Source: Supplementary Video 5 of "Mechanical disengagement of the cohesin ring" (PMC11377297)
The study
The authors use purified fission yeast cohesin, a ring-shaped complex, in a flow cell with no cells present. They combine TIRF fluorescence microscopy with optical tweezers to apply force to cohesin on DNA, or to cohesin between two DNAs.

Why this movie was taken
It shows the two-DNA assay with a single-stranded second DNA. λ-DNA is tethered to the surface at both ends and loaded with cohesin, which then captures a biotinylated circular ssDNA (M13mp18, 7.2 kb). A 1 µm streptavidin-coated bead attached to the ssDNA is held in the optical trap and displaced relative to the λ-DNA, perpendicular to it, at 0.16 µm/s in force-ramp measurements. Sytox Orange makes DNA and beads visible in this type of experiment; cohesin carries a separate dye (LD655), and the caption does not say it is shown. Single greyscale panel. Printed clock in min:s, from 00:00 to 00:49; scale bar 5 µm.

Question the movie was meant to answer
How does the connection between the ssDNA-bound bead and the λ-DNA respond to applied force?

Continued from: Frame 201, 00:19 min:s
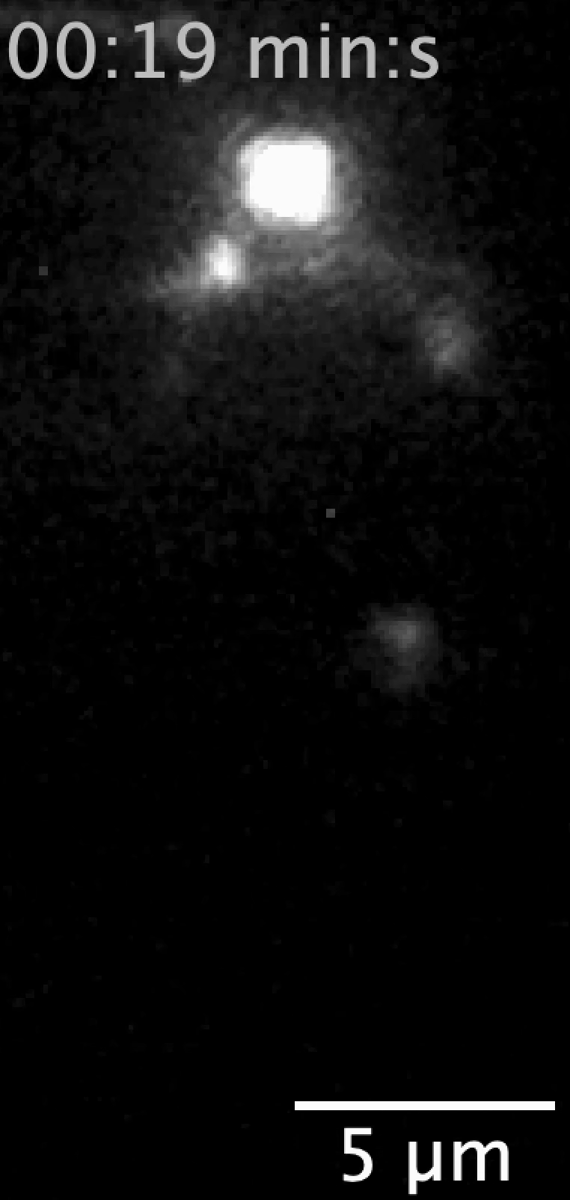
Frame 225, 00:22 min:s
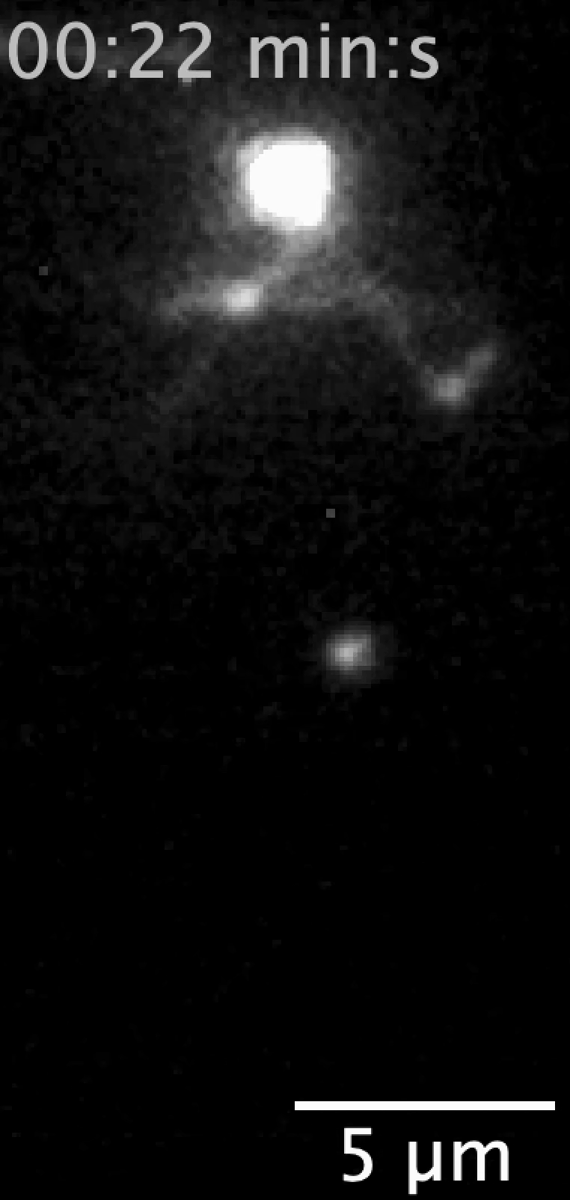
The λ-DNA's two arms begin to separate from the neighbouring strand, so cohesin may be starting to carry a small load. The Sytox-stained arch rises to a peak beneath the bead near 21 s, flattens within about a second into a nearly straight band, then bows again. That band keeps receding at the rate of the neighbouring strand and is probably that strand fluctuating. From 21–22 s, fainter lines run beyond it on both sides: one slopes to the coil, the other passes the bright spot and continues outward. Together they resemble a slack λ-DNA V, with the bright spot probably a separate coil lying over one arm.

A thin strand now joins the bead's underside to the spot, but it appears only at the end and could be a passing coil. Elsewhere a dim gap of up to about 1 µm remains beneath the bead, where haze could hide the arms.

The bead holds still while all three coils end about 0.3–0.9 µm farther from it. Continued stage travel of about 0.6 µm would fit, with coil motion added. Tension is probably still low, since neither arm is clearly straight.

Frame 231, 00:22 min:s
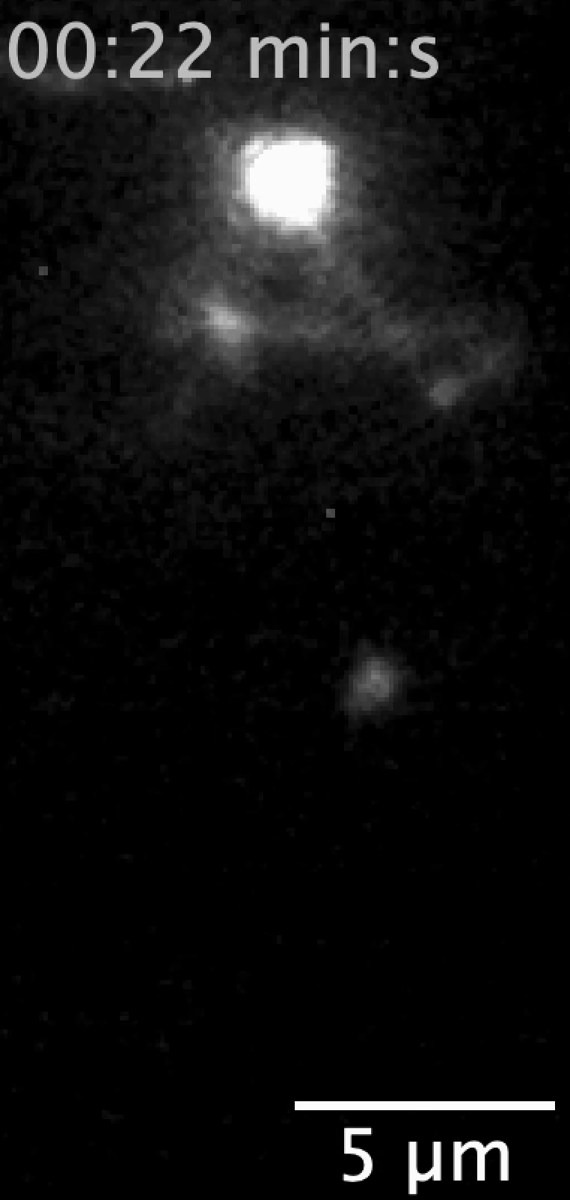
The DNA near the bead is still mobile, and this step weakens one candidate for the cohesin–ssDNA junction. Within a fraction of a second, the strand joining the bead's underside to the bright spot disappears, and the spot spreads and shifts about 0.6 µm farther away. As suspected at 22 s, the strand was probably a passing DNA coil, because a connection under steady load should not vanish while the bead stays put. It could also have left the shallow TIRF field.

The remaining Sytox-stained DNA suggests two paths: a faint slope from the bead's lower flank toward the other coil, and a flatter band about 2 µm from the bead with a dim gap between. The slope could be a λ-DNA arm meeting the bead. The band lies where the neighbouring strand should now be and is more likely that separate DNA.

The distant DNA shifts about 0.8 µm, whereas the nearer coil dims but barely moves. In half a second the stage should travel less than 0.2 µm, so these uneven shifts are coil fluctuation and do not count against the ramp. Force on cohesin is probably still low.

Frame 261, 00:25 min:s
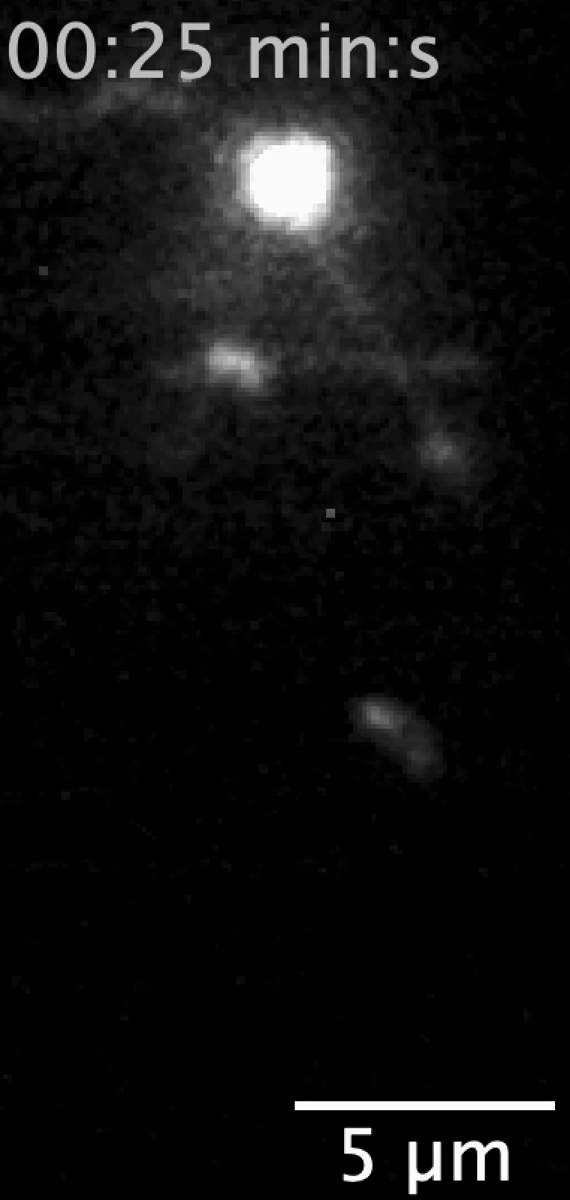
The stage keeps carrying the surface-anchored DNA away from the trapped bead, and the cohesin link may now be under growing, though still modest, load. Over about three seconds the bead stays put, while the two nearer coils and the distant DNA end roughly 0.7–1.1 µm farther from it. DNA entering view on the bead's opposite side shifts the same way. Together these fit steady travel of nearly 0.3 µm/s, as since about 9 s, rather than the stated 0.16 µm/s.

Near 23 s a faint stem joins the bead to the arch's peak. The arch then flattens into a nearly straight band, while a separate thin, straighter strand slopes from the bead's lower flank, crosses the band and reaches toward one coil. Crossing shows that these are different molecules: the sloping strand is the better candidate for a λ-DNA arm, and the band for the neighbouring tethered DNA that passed the bead earlier. The opposite arm remains only haze near the bead, so cohesin's role is still inferred. The stem may have been that neighbour brushing the bead or ssDNA, but it did not last.

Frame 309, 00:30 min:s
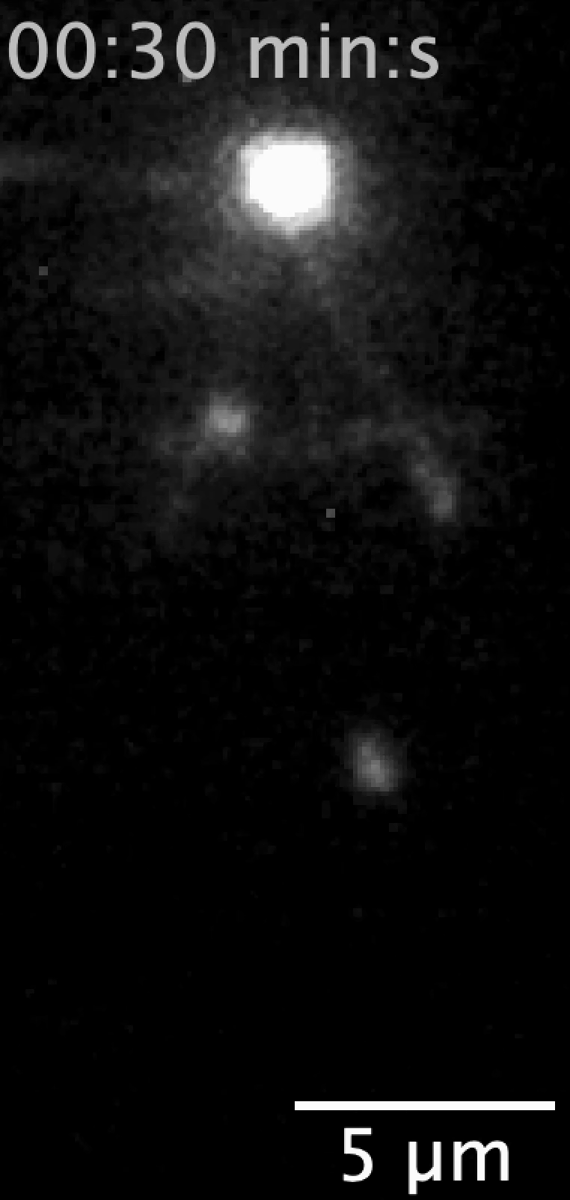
The λ-DNA is now probably being drawn into a deepening V, so the cohesin–ssDNA link seems to be holding under rising load. The bead stays in place while the nearer coil, the distant DNA and the strand on the bead's far side end about 0.6–1.2 µm along the pull. Stage travel at the rate seen so far would give about 1.3 µm in five seconds, so the shifts fit steady pulling with coil fluctuation added.

The thin strand from the bead's lower flank persists, reaching a straight path of several micrometres toward the coil on that side, as a λ-DNA arm under some tension would. On the other side, faint signal slopes outward beyond the bright spot, where a second arm could lie, but its link to the bead is lost in haze.

The band crossing below keeps bowing and flattening as it moves away, so it is a separate, slacker tethered DNA rather than λ-DNA released from the bead. No rupture is visible. The junction remains unresolved, so λ-DNA stuck directly to the bead could look the same.

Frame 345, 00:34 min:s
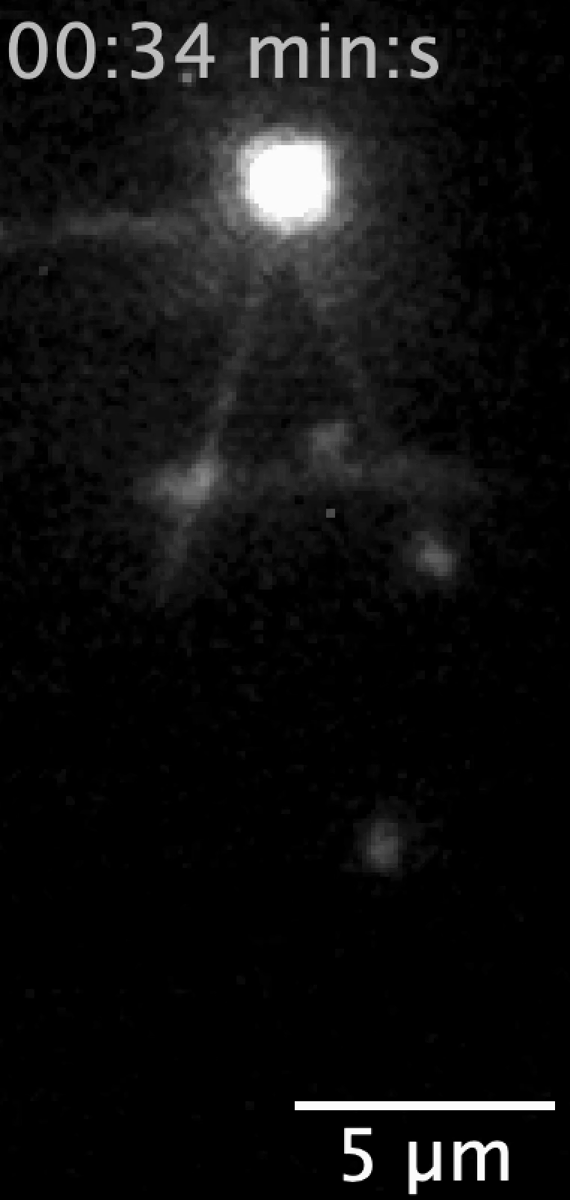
The λ-DNA is now drawn into a recognisable V, so the bead connection is holding as force rises. By about 33 s two thin, straight Sytox-stained arms converge at the bead's lower edge, about 45° apart. The previously missing arm emerges from the haze and runs past the bright spot, probably a coil overlying it. Straightening of both arms fits tension suppressing thermal bending, unlike the mobile coils nearby.

If the arms end where they fade, they measure roughly 7.5–8.5 µm each, close in total to λ-DNA's 16.5 µm unstained contour length. Slack is therefore probably running out, and force should climb more steeply. The bead itself has not yet moved measurably.

The other DNAs end about 1.2–1.6 µm along the pull, against about 1 µm expected at the steady rate, and fluctuation makes up the rest. The crossing band persists outside the V, supporting a separate DNA. One arm fades in its lower part by 34 s, but its upper part still reaches toward the bead, so this is not rupture. The apex lies in glare, leaving a cohesin–ssDNA link indistinguishable from direct bead attachment. With bead and anchors both fixed sideways, arm length would not reveal λ-DNA sliding through the ring.

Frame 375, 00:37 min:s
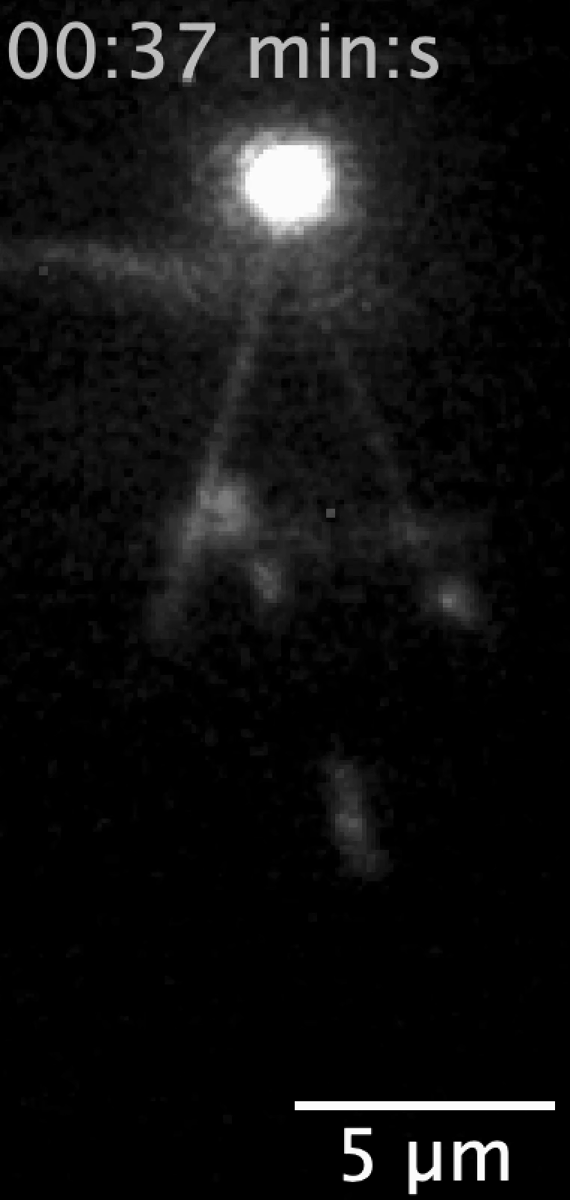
The connection now begins to pull the bead out of its resting place, so the force through it is rising. The bead shifts only about 0.04 µm, barely above measurement noise, but toward the λ-DNA, as a trapped bead would under load. Meanwhile the visible outer end of one arm moves about 0.7 µm along the pull. The arm that had faded is again traceable as a straight, thin strand reaching close to the outer coil, which confirms that its fading was not rupture.

Both arms now measure about 9 µm, together more than λ-DNA's unstained 16.5 µm. Slack should therefore be gone, and the bead's shift starting just now fits that. Intercalated Sytox Orange can lengthen the DNA beyond this limit. With the arms only about 35° apart, their tensions add nearly fully, so the link should bear almost twice the tension in either arm if both pull equally.

The arms' lines converge close to the bead's surface, fitting a cohesin junction on short or compact ssDNA, or λ-DNA stuck directly to the bead. Beside one arm, a coil condenses and spreads while the arm stays straight, supporting separate, slack DNA. Their similar lengths follow from where the bead and anchors sit and do not rule out sliding.

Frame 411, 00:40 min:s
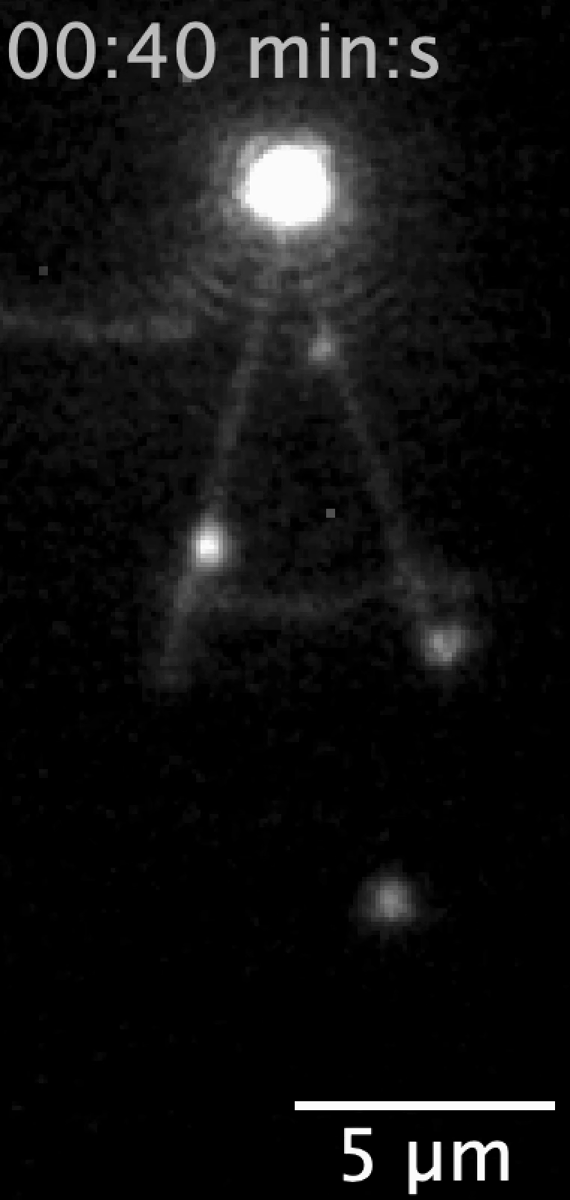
The connection holds while clearly loaded: the bead is drawn a further 0.08 µm or so toward the λ-DNA, in step with the V narrowing to about 32°. In an optical trap, displacement from the centre reports force, so force through the cohesin link is probably rising steeply, though the trap stiffness needed to state it is not given. One arm's outer end and the coil at the other move about 0.9–1.0 µm along the pull, as steady stage travel predicts, and both arms stay thin and straight.

The arms project to a point about 0.4–0.5 µm from the bead's centre, roughly the radius of a 1 µm bead. Little extended ssDNA can therefore lie between bead and junction in this view. From that point the visible arms total roughly 18 µm, beyond λ-DNA's unstained contour. Sytox Orange binds more as DNA is tensioned, lengthening it by about 0.34 nm per dye [PMC4557362], which could explain the excess.

A coil on one arm swings aside, then condenses while that arm stays straight, as slack, separately anchored DNA would. A small spot appears on the other arm near the bead only at 40 s; it is probably passing DNA and cannot be called cohesin.

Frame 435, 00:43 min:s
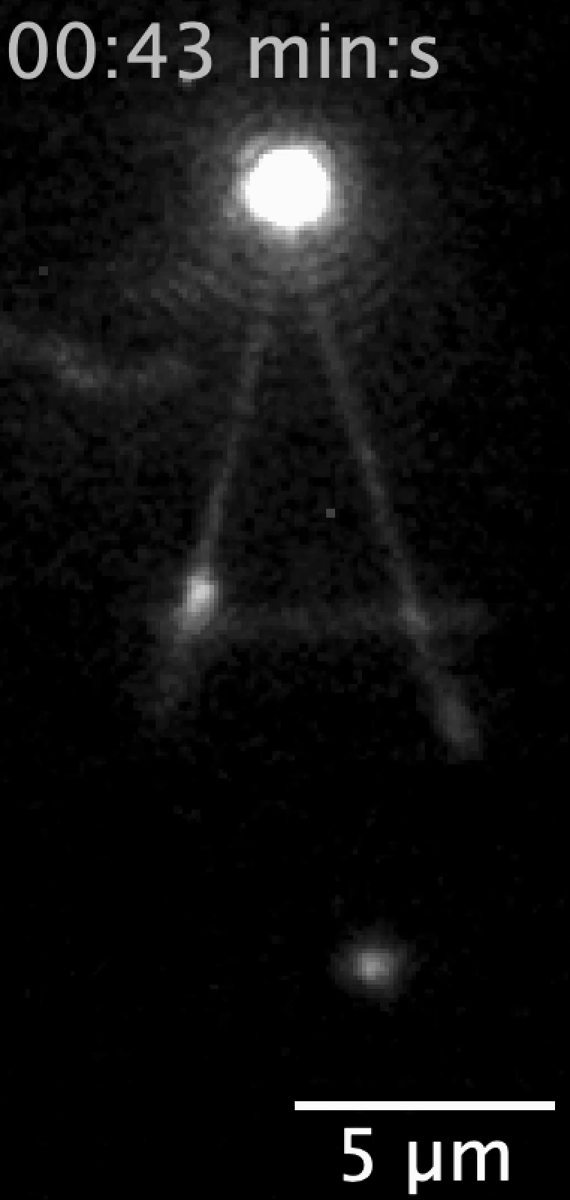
The connection is now under its highest visible load, and it still holds. The bead is drawn another 0.05 µm toward the λ-DNA, so it lies about 0.2 µm from where it rested when first trapped. The surface-anchored DNAs move farther along the pull, and both λ-DNA arms remain thin and straight as the V narrows to about 30°. Neither arm recoils, as a broken cohesin link or lost anchor would allow.

The coil at one arm's outer end dims and opens into a broad streak in line with the arm, making that arm seem about 2 µm longer, while the other ends in a similarly diffuse tail. Counting both tails gives about 20 µm of DNA. Sytox Orange binding more tightly under tension could lengthen the λ-DNA this far, but slack neighbouring DNA may add to the tails.

The small spot on the arm near the bead is gone by 41 s, supporting passing DNA. The bead and surface anchors fix where the arms run, so their lengths cannot show whether cohesin stays at one place on the λ-DNA or lets it slide through.

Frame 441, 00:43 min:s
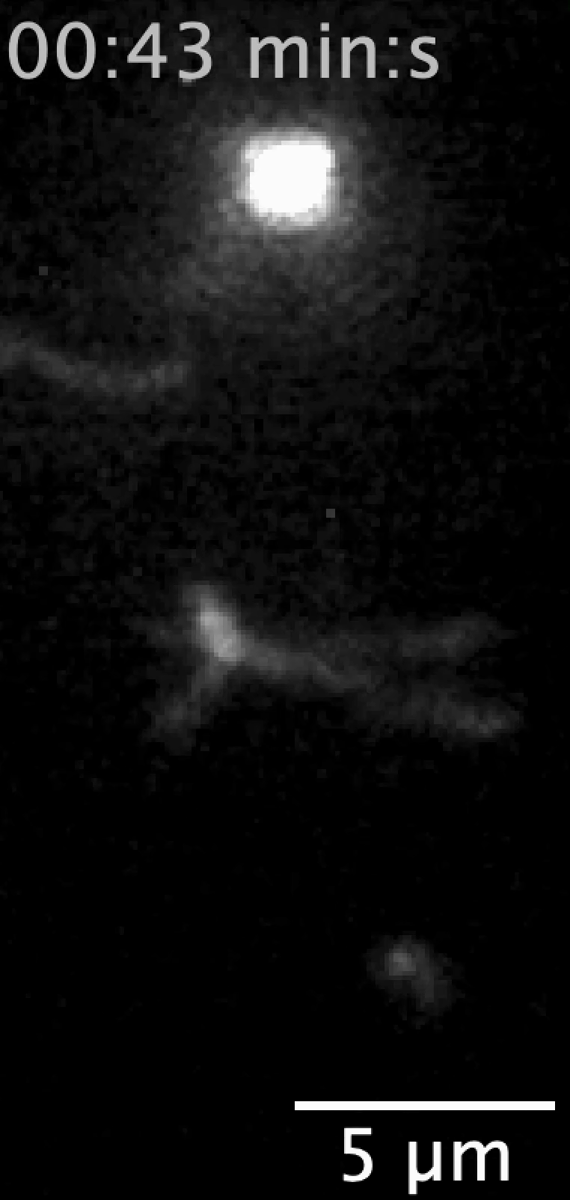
The connection between bead and λ-DNA has given way. Within about half a second both straight arms vanish together, and the bead snaps back about 0.2 µm away from the DNA, close to where it rested before it was loaded. That recoil shows that force through the connection was lost at once; the bead had been held off the trap centre by the λ-DNA.

Where the arms ended, two loose Sytox-stained strands now overlap on one side and diverge on the other. One ends where the crossing neighbour ended, and the other runs from one arm's outer end to the other's, spanning roughly 6 µm. The latter fits λ-DNA released at its apex and recoiling between two intact anchors. Losing one surface anchor should leave an arm trailing from the bead or collapsed at one end, and a cut λ-DNA should leave two separate coils. The strand's ends also show that the diffuse tails belonged, at least partly, to λ-DNA.

The break is therefore probably in the cohesin–ssDNA–bead chain. Cohesin opening is a good candidate because biotin–streptavidin bonds are strong, but ssDNA breakage or loss of direct DNA–bead sticking would look the same.

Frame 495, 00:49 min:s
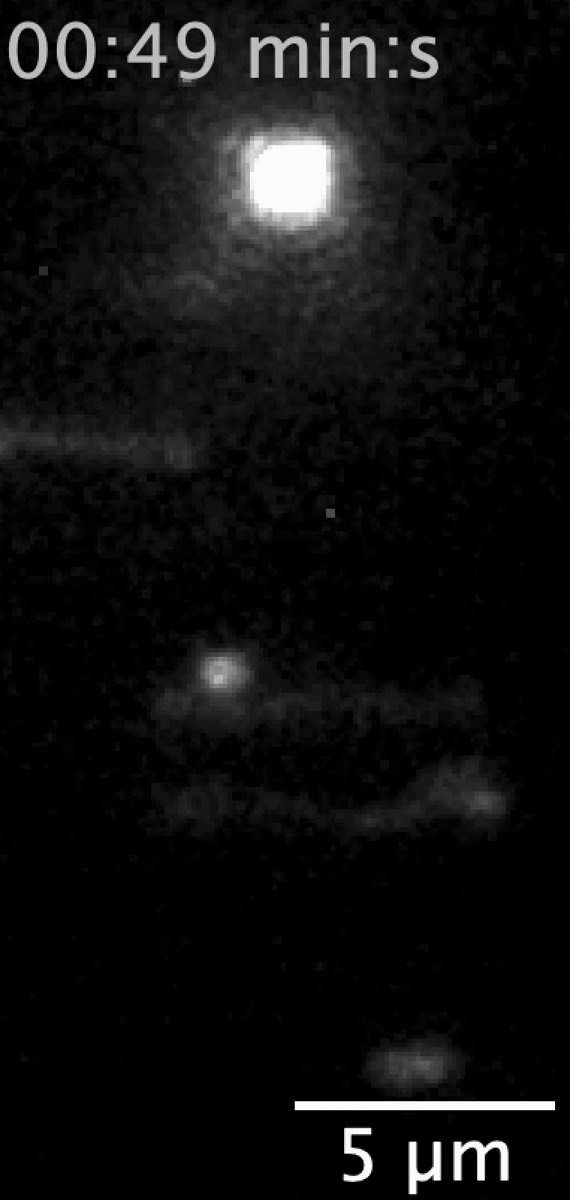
The λ-DNA has relaxed between intact anchors, and nothing pulls on the trapped bead any longer. Over six seconds the overlapping signal left at rupture separates into two faint, roughly parallel Sytox-stained strands about 2.2 µm apart, each spanning about 6 µm. The strand nearer the bead continues the path of the crossing neighbour. The farther one runs between the places where the two arms ended, so it is most likely the released λ-DNA. Both stay extended and gently wavy, as slack, doubly tethered DNA should. This strengthens the case against a cut λ-DNA or lost anchor and places the break between λ-DNA and bead.

The stage keeps carrying the surface-anchored DNAs about 1.5 µm farther along the pull, yet the bead now stays at its resting place to within a few hundredths of a micrometre. No V re-forms, and the link shows no sign of re-forming. The bright coils swing independently, as singly tethered DNA would.

The connection thus held during loading, then failed abruptly. Cohesin opening remains a good guess, but neither the failed component nor the force in piconewtons is visible here.

